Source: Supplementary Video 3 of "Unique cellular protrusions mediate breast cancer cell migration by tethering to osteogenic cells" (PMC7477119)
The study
The authors grow breast cancer cells with cells of the bone-forming (osteogenic) lineage and ask whether and how these neighbours affect the cancer cells' movement.

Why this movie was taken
It is a closer live view of individual cells in the mixed culture. MCF-7 human breast cancer cells are labelled red; hFOB 1.19 human osteoblasts appear to be the unlabelled cells, seen only in the grey transmitted-light image. Red brightness varies between cells, and fine red speckle covers the background. Single panel, no drug or gene knockdown stated. Probably filmed on a BioTek Cytation 5 at 37 °C and 5% CO2, as stated for the matching figure. The printed clock runs from 09:40 to 33:20, read here as hours:minutes (units not printed); over 72 frames this is about 20 min per frame. The supplement gives a 150 µm scale bar, but none is visible in the first and last frames.

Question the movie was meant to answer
How do the shapes and positions of the cancer cells and osteoblasts change over time in shared culture, and how, if at all, do the two cell types interact?

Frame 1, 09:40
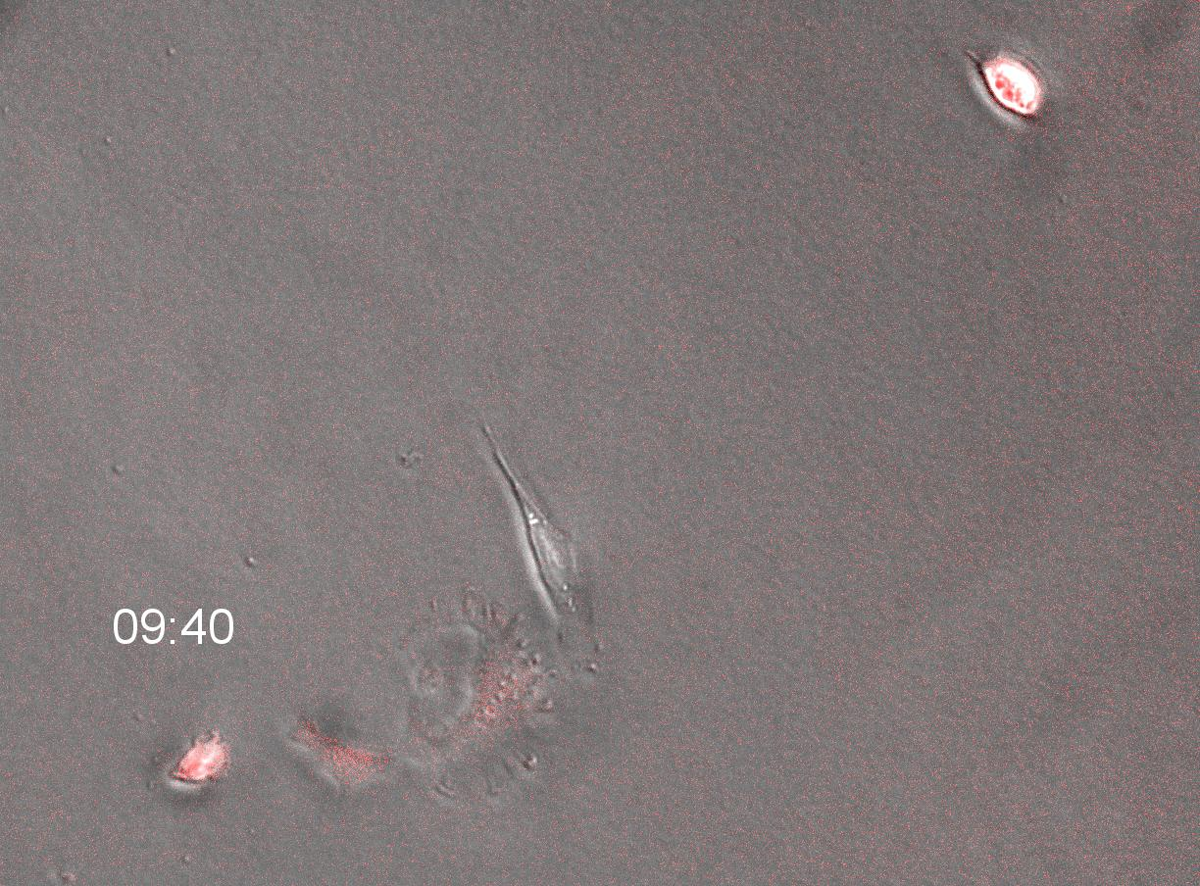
This sparse mixed culture brings together two cell types with different ways of moving. MCF-7 cells are epithelial: in other work they hold together through E-cadherin, form islands and migrate little on their own. hFOB osteoblasts are mesenchymal. They pull themselves along with actin-rich protrusions and integrin adhesions, and osteoblasts also secrete collagen and chemokines that could guide or loosen cancer cells. The experiment asks whether these neighbours change MCF-7 shape and movement, by touch or by secreted signals.

Nearly ten hours in, the cells have attached but formed no layer, so each can be followed singly. An unlabelled spindle cell, probably an osteoblast, is polarised, with a long tapering process at one end and its broader end close to a very flat, widely spread cell. That cell has a scalloped, radially ridged margin, suggesting protrusion or retraction around much of its edge rather than one committed front. Its weak, granular label suggests a dimly labelled MCF-7 cell, though an osteoblast that took up label is possible. Beside it lies another dim, flattened labelled cell, and farther out a bright, compact MCF-7 cell. A second bright MCF-7 cell sits far away, isolated and little spread, a useful comparison. One frame shows proximity, but neither movement nor confirmed contact.

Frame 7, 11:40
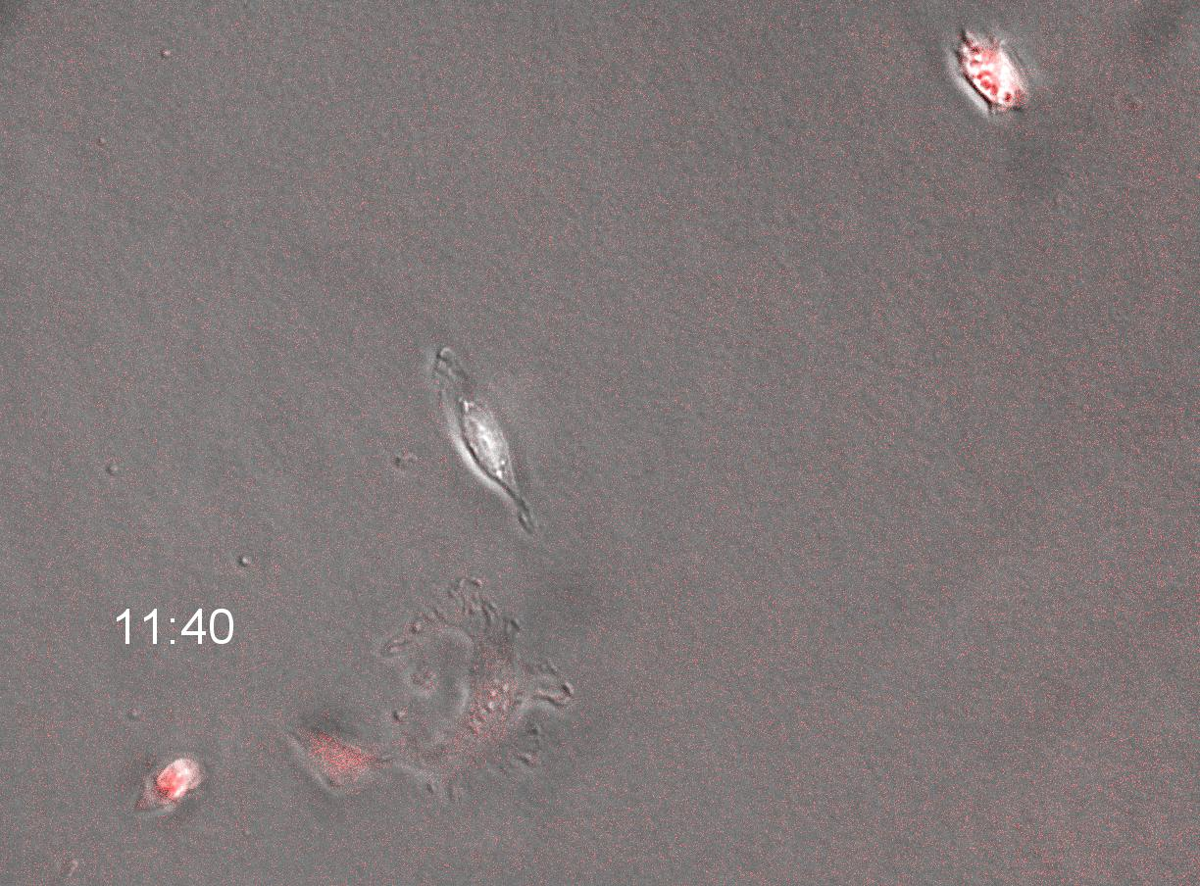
The unlabelled spindle cell, the presumed osteoblast, touches its flat neighbour, then reverses and leaves. At first its near end fans out and meets the flat cell's margin. By 10:40 only a thin strand joins them, while the cell's opposite process lengthens. By 11:00 the cell is stretched taut between two ends; twenty minutes later the near end has let go and the body is short, thick and bright, and it moves farther off by 11:40. This stretch-and-snap is typical of mesenchymal migration: the front probably grips through integrin adhesions while actomyosin tension builds until the rear adhesions fail. Reversal after touch fits contact inhibition of locomotion, but one encounter cannot exclude a spontaneous switch of polarity.

The flat cell stays put, its ridges remodelling, and keeps a prominent protrusion on the side where they met. It also remains close to the dim labelled cell, with a thin apparent link. The bright MCF-7 cells change shape but shift only slightly; round, vacuole-like compartments become more obvious in the isolated one, so osteoblast contact cannot explain that.

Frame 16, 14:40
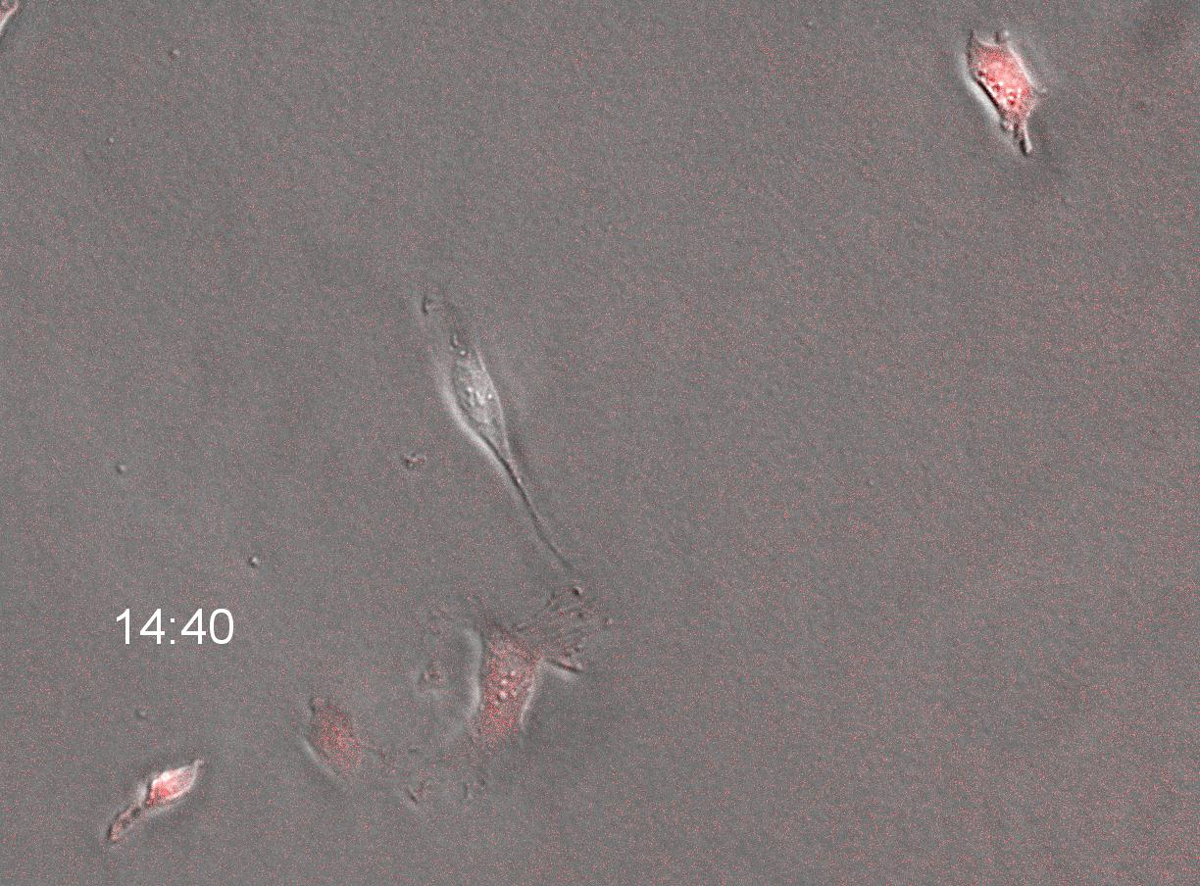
The spindle cell, the presumed osteoblast, comes back to the flat labelled cell and leaves again, so their meeting is now a repeated cycle. It sends a thin process toward its neighbour by 12:20, brings its body and a fanned front up to the flat cell's margin by 12:40–13:00, then stretches thin. By 14:00 its near end has let go, leaving a short, bright body and only a faint strand along the old path. The body moves farther off, yet a new, thin process lengthens back along that path and nears the flat cell by 14:40. A second reversal near the same neighbour strengthens contact inhibition as an explanation, but the earlier turn back with no cell touching it, and now the regrowing process, show that this bipolar cell can also switch fronts without contact, perhaps spontaneously or toward a secreted cue.

The flat cell now polarises: by 14:00 it pushes a broad, ribbed protrusion toward the departing cell, and its opposite side narrows. Contact may have biased Rac-driven actin assembly there, though timing alone cannot prove it. Its strand to the dim cell is drawn out thin and straight until 13:40, then largely disappears. Both bright MCF-7 cells extend processes, including the isolated one, whose vacuoles become less obvious, so touching an osteoblast is not required.

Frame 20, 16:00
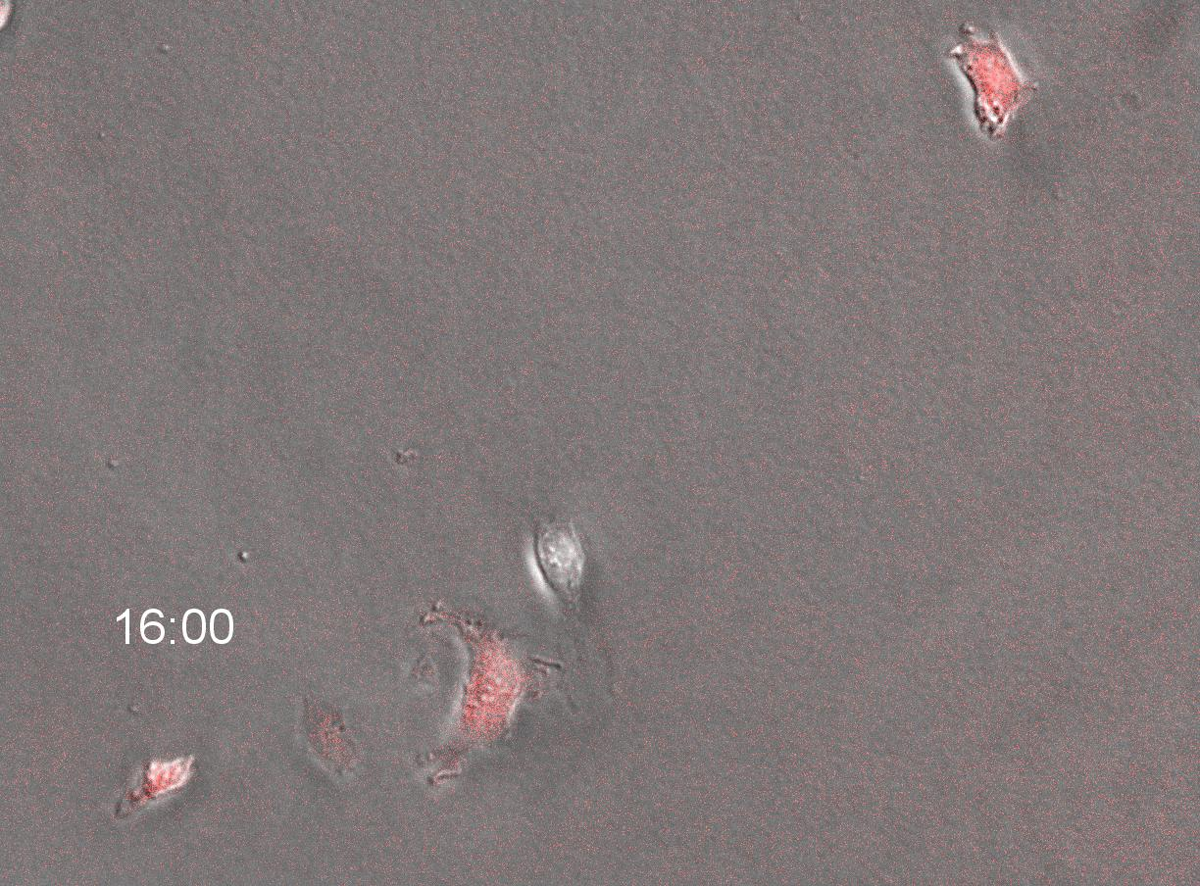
The presumed osteoblast reverses again and returns to its flat labelled neighbour, turning its trailing tail into a front. By 15:00 the tail, whose tip lay beside the neighbour's ribbed protrusion, has broadened into a thin veil. The body then follows and the old front narrows into a rear. By 16:00 that rear has pulled in, leaving a short, thick body with a faint veil beside the flat cell. Probably Rac-driven actin assembly restarted at the tail while myosin contracted the other end. Reversing toward a neighbour it was nearly touching weakens simple contact inhibition; a secreted cue or spontaneous oscillation also fits.

The flat cell's protrusion collapses into a crumpled knot by 15:00, possibly on contact, and the cell becomes crescent-shaped, with arms at both ends. Its link to the dim labelled cell re-forms, tightens by 15:40 and is gone by 16:00, so these attachments are transient. Both bright MCF-7 cells reshape their processes with little displacement.

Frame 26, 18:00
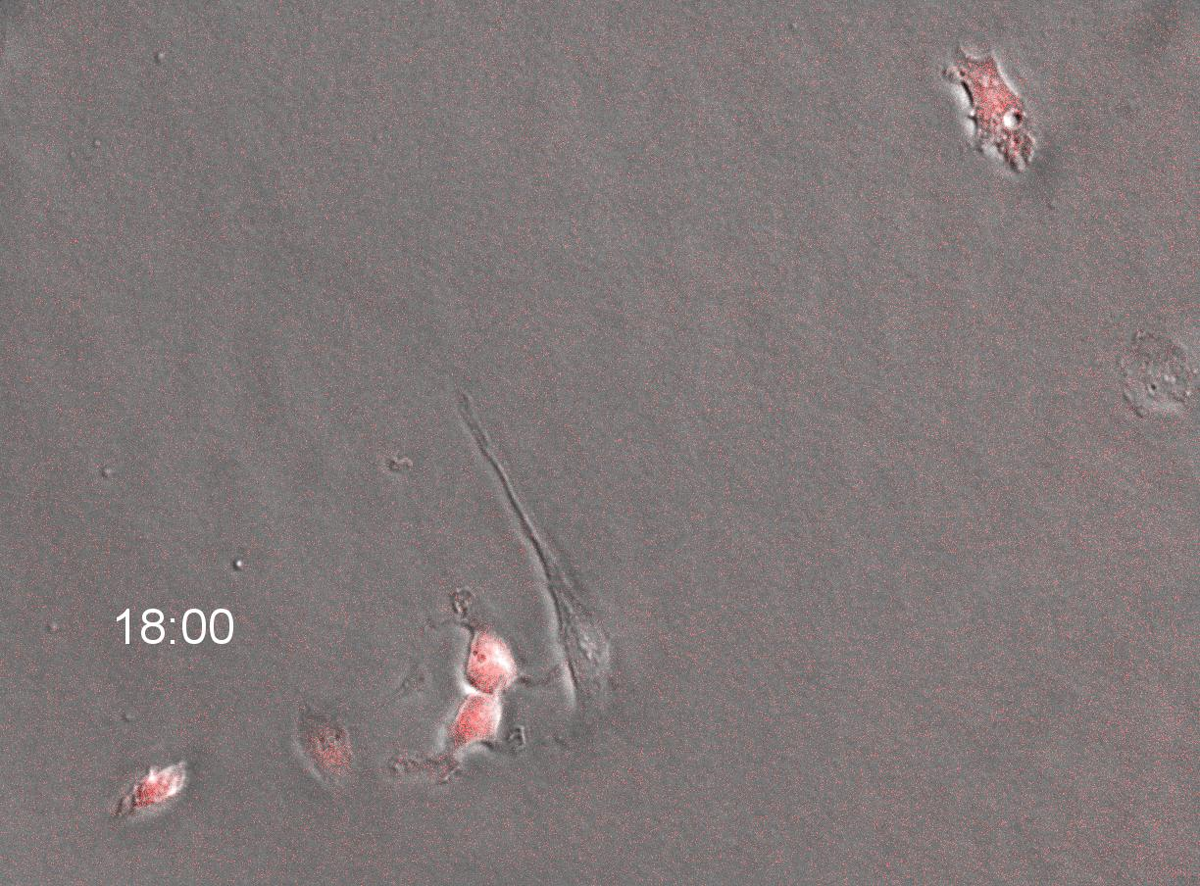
The flat labelled cell divides beside the presumed osteoblast. It contracts and thickens by 17:00, is compact with a faint band across it by 17:20 (possibly the metaphase plate, though DNA is unlabelled), and is cleaved into two rounded daughters by 17:40. Mitotic rounding probably combines cortical myosin tension with swelling, and an actomyosin ring then pinches the middle. Its brighter label need not mean more dye, since a thicker cell puts more label in the light path. This makes a dimly labelled, spread MCF-7 cell more plausible. The arms persist through division, and the daughters separate along the line between the two end arms, as expected if retained adhesions guide the spindle. Abscission cannot be judged.

The osteoblast re-elongates, touches a side arm by 16:20 and stays linked by a strand through 18:00 while its far process shortens and regrows. Such prolonged contact further weakens simple repulsion, but does not show that it triggered division. Another flat, unlabelled cell enters far away, and the isolated MCF-7 cell again shows a prominent vacuole.

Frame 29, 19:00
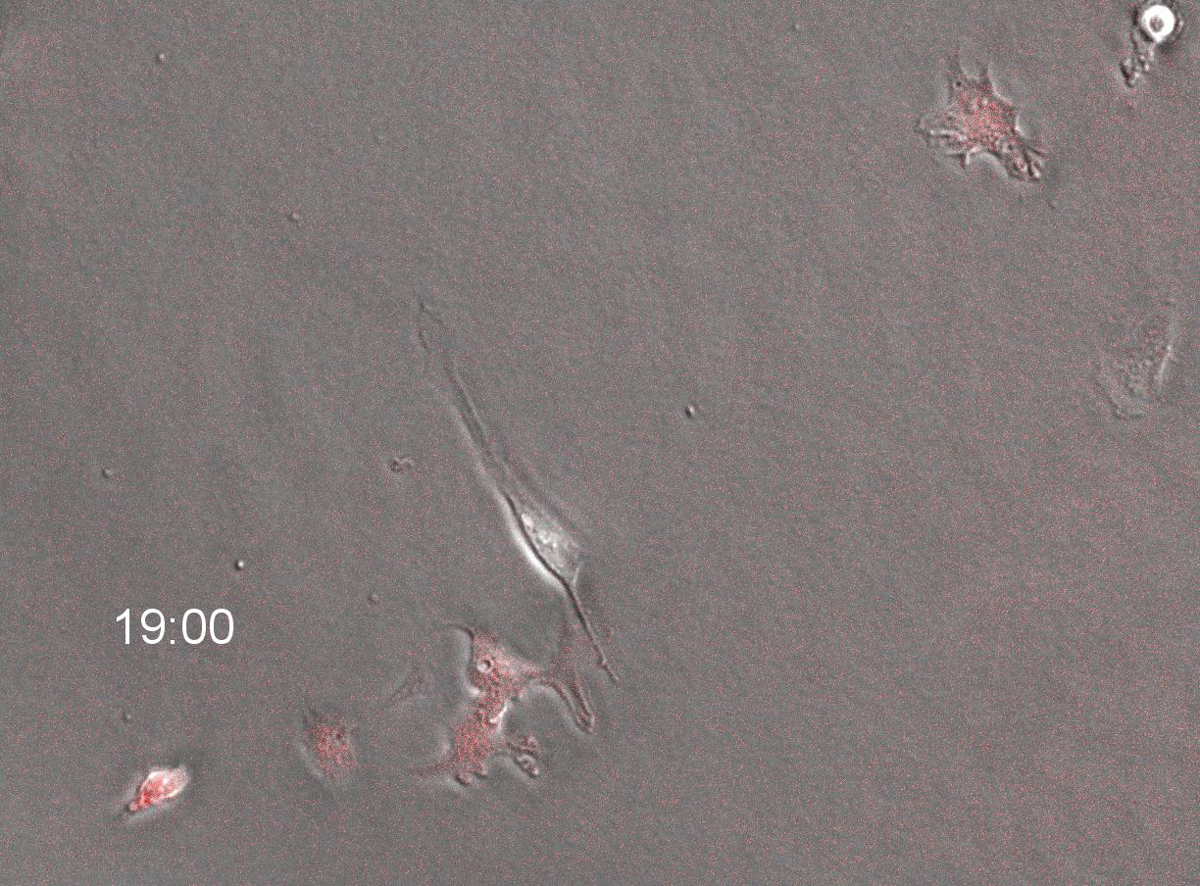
Both daughters leave mitosis and re-spread from the arms their mother kept. By 18:20 they have flattened and their label has dimmed again, as expected when cortical tension falls and integrin adhesions and Rac-driven protrusion resume. They still adjoin at 19:00, so a midbody or cell-cell junctions could join them.

The upper daughter's side arm, which was touching the presumed osteoblast, broadens by 18:40 into a forked, labelled fan. Contact may steer it, but the lower daughter also builds ruffles around an old side arm without visible osteoblast contact, so adhesion sites retained through mitosis could explain both.

The osteoblast reverses away: its far process widens and lengthens, its body thickens and moves off by 18:40, and a thin tail stays beside the fan, probably held by rear adhesions.

The isolated MCF-7 cell loses its obvious vacuole by 18:20, then spreads into a spiky star without touching an osteoblast. Another cell enters nearby, still spread and without detectable label at 18:40, then rounds up by 19:00, leaving a beaded tail behind it. It could be entering mitosis, detaching or dying; it may be an osteoblast or a poorly labelled MCF-7 cell.

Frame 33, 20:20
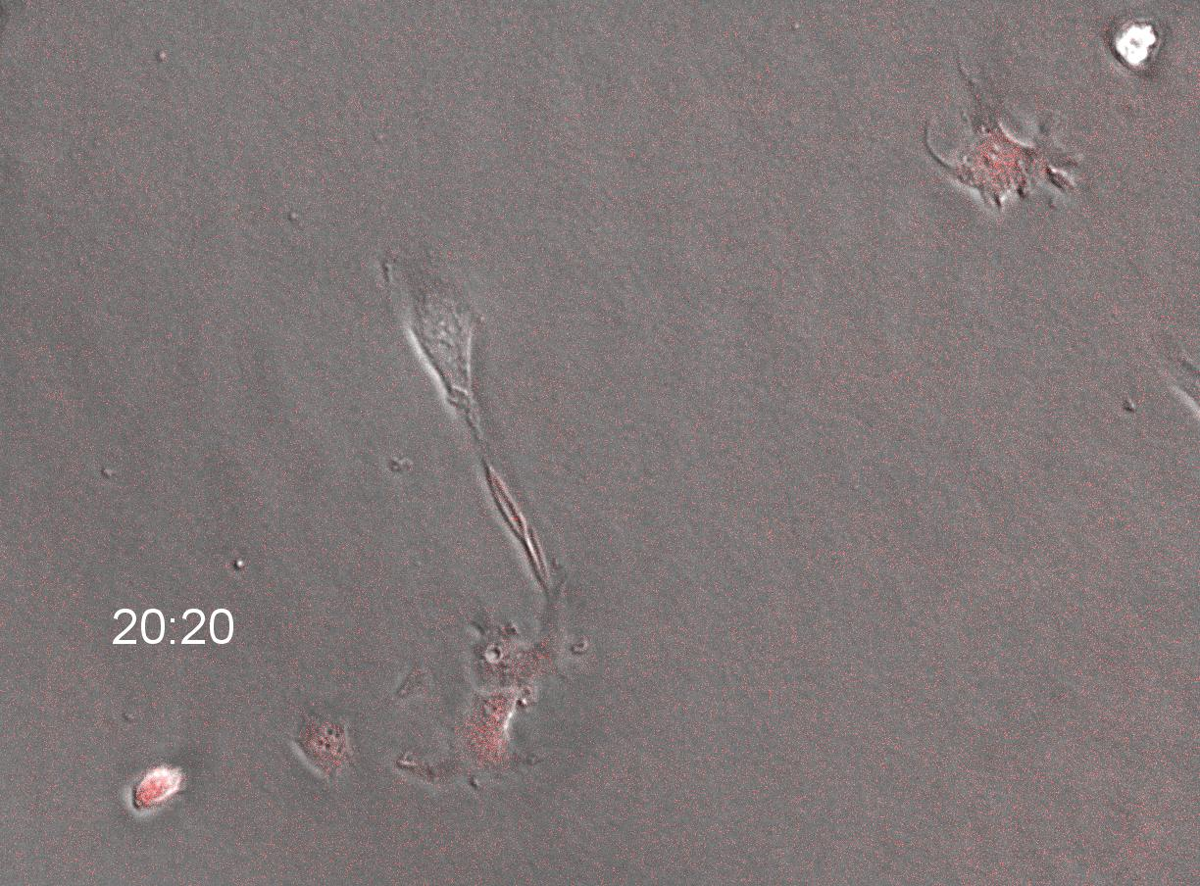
The presumed osteoblast retreats again, but this time the upper labelled daughter stays attached and extends along its tail. By 19:20 the daughter's forked fan has pulled back to a compact knob where the osteoblast's curved tail meets it. Labelled processes then reach up the tail by 19:40, and by 20:20 a slender, labelled thickening lies well along it while the daughter's body flattens and dims. The daughter may be using the tail as a track, with Rac-driven actin assembly, or being drawn out through an adhesion as the osteoblast pulls. The overlap cannot separate these, nor exclude label transfer.

The osteoblast moves its body toward a broad front until 20:00, then stalls and spreads, still tethered. Persistent linkage argues further against simple repulsion.

The lower daughter stays beside its sister and extends an arm toward the dim labelled cell. The isolated MCF-7 cell shifts and grows long, curved processes without osteoblast contact, so its protrusive activity needs no touch. The rounded cell becomes lumpy but shows no cleavage, making blebbing or death more plausible.

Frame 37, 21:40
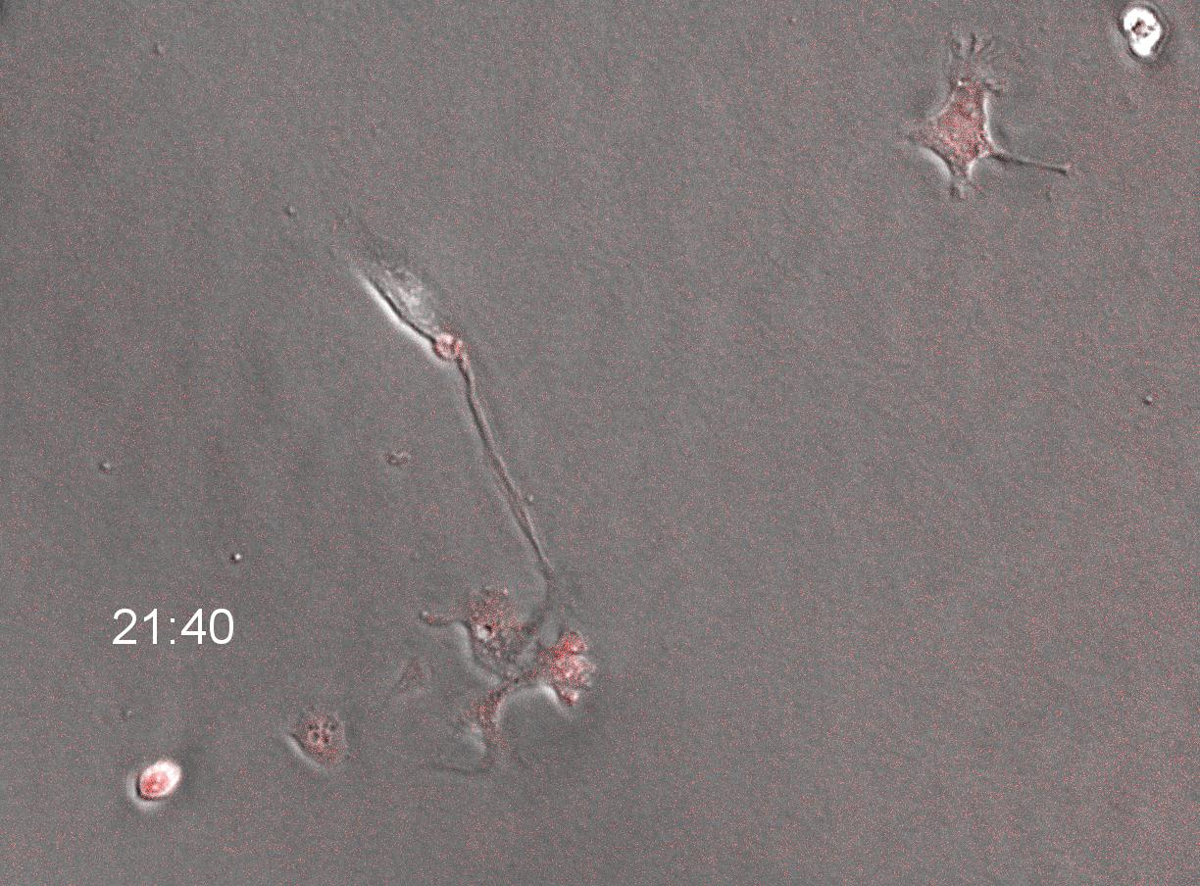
Labelled material moves along the tether from the upper daughter to the presumed osteoblast. The slender thickening pauses until 20:40, then advances up the tail, reaching the osteoblast's rear by 21:20 and becoming a compact, labelled knob there by 21:40. The tether behind it thins but still spans the gap. The osteoblast moves only slightly, so pulling alone does not easily explain the bulge's travel. The daughter may be sending a mobile protrusion or packet of cytoplasm along the tail, probably driven by actin or motors; osteoblast traction could contribute. The overlap cannot show whether label has entered the osteoblast. Its front narrows and its body thickens, possibly contracting after contact.

The lower daughter extends past its sister toward the tether's base. Its leading lobe thickens and ruffles by 21:40, while a narrow neck joins it to a shrinking rear.

The isolated MCF-7 cell replaces its side protrusion with a fan in a new direction, leaving a thin trailing fibre and shifting its body. It can therefore repolarise and migrate without osteoblast contact, though secreted cues remain possible.

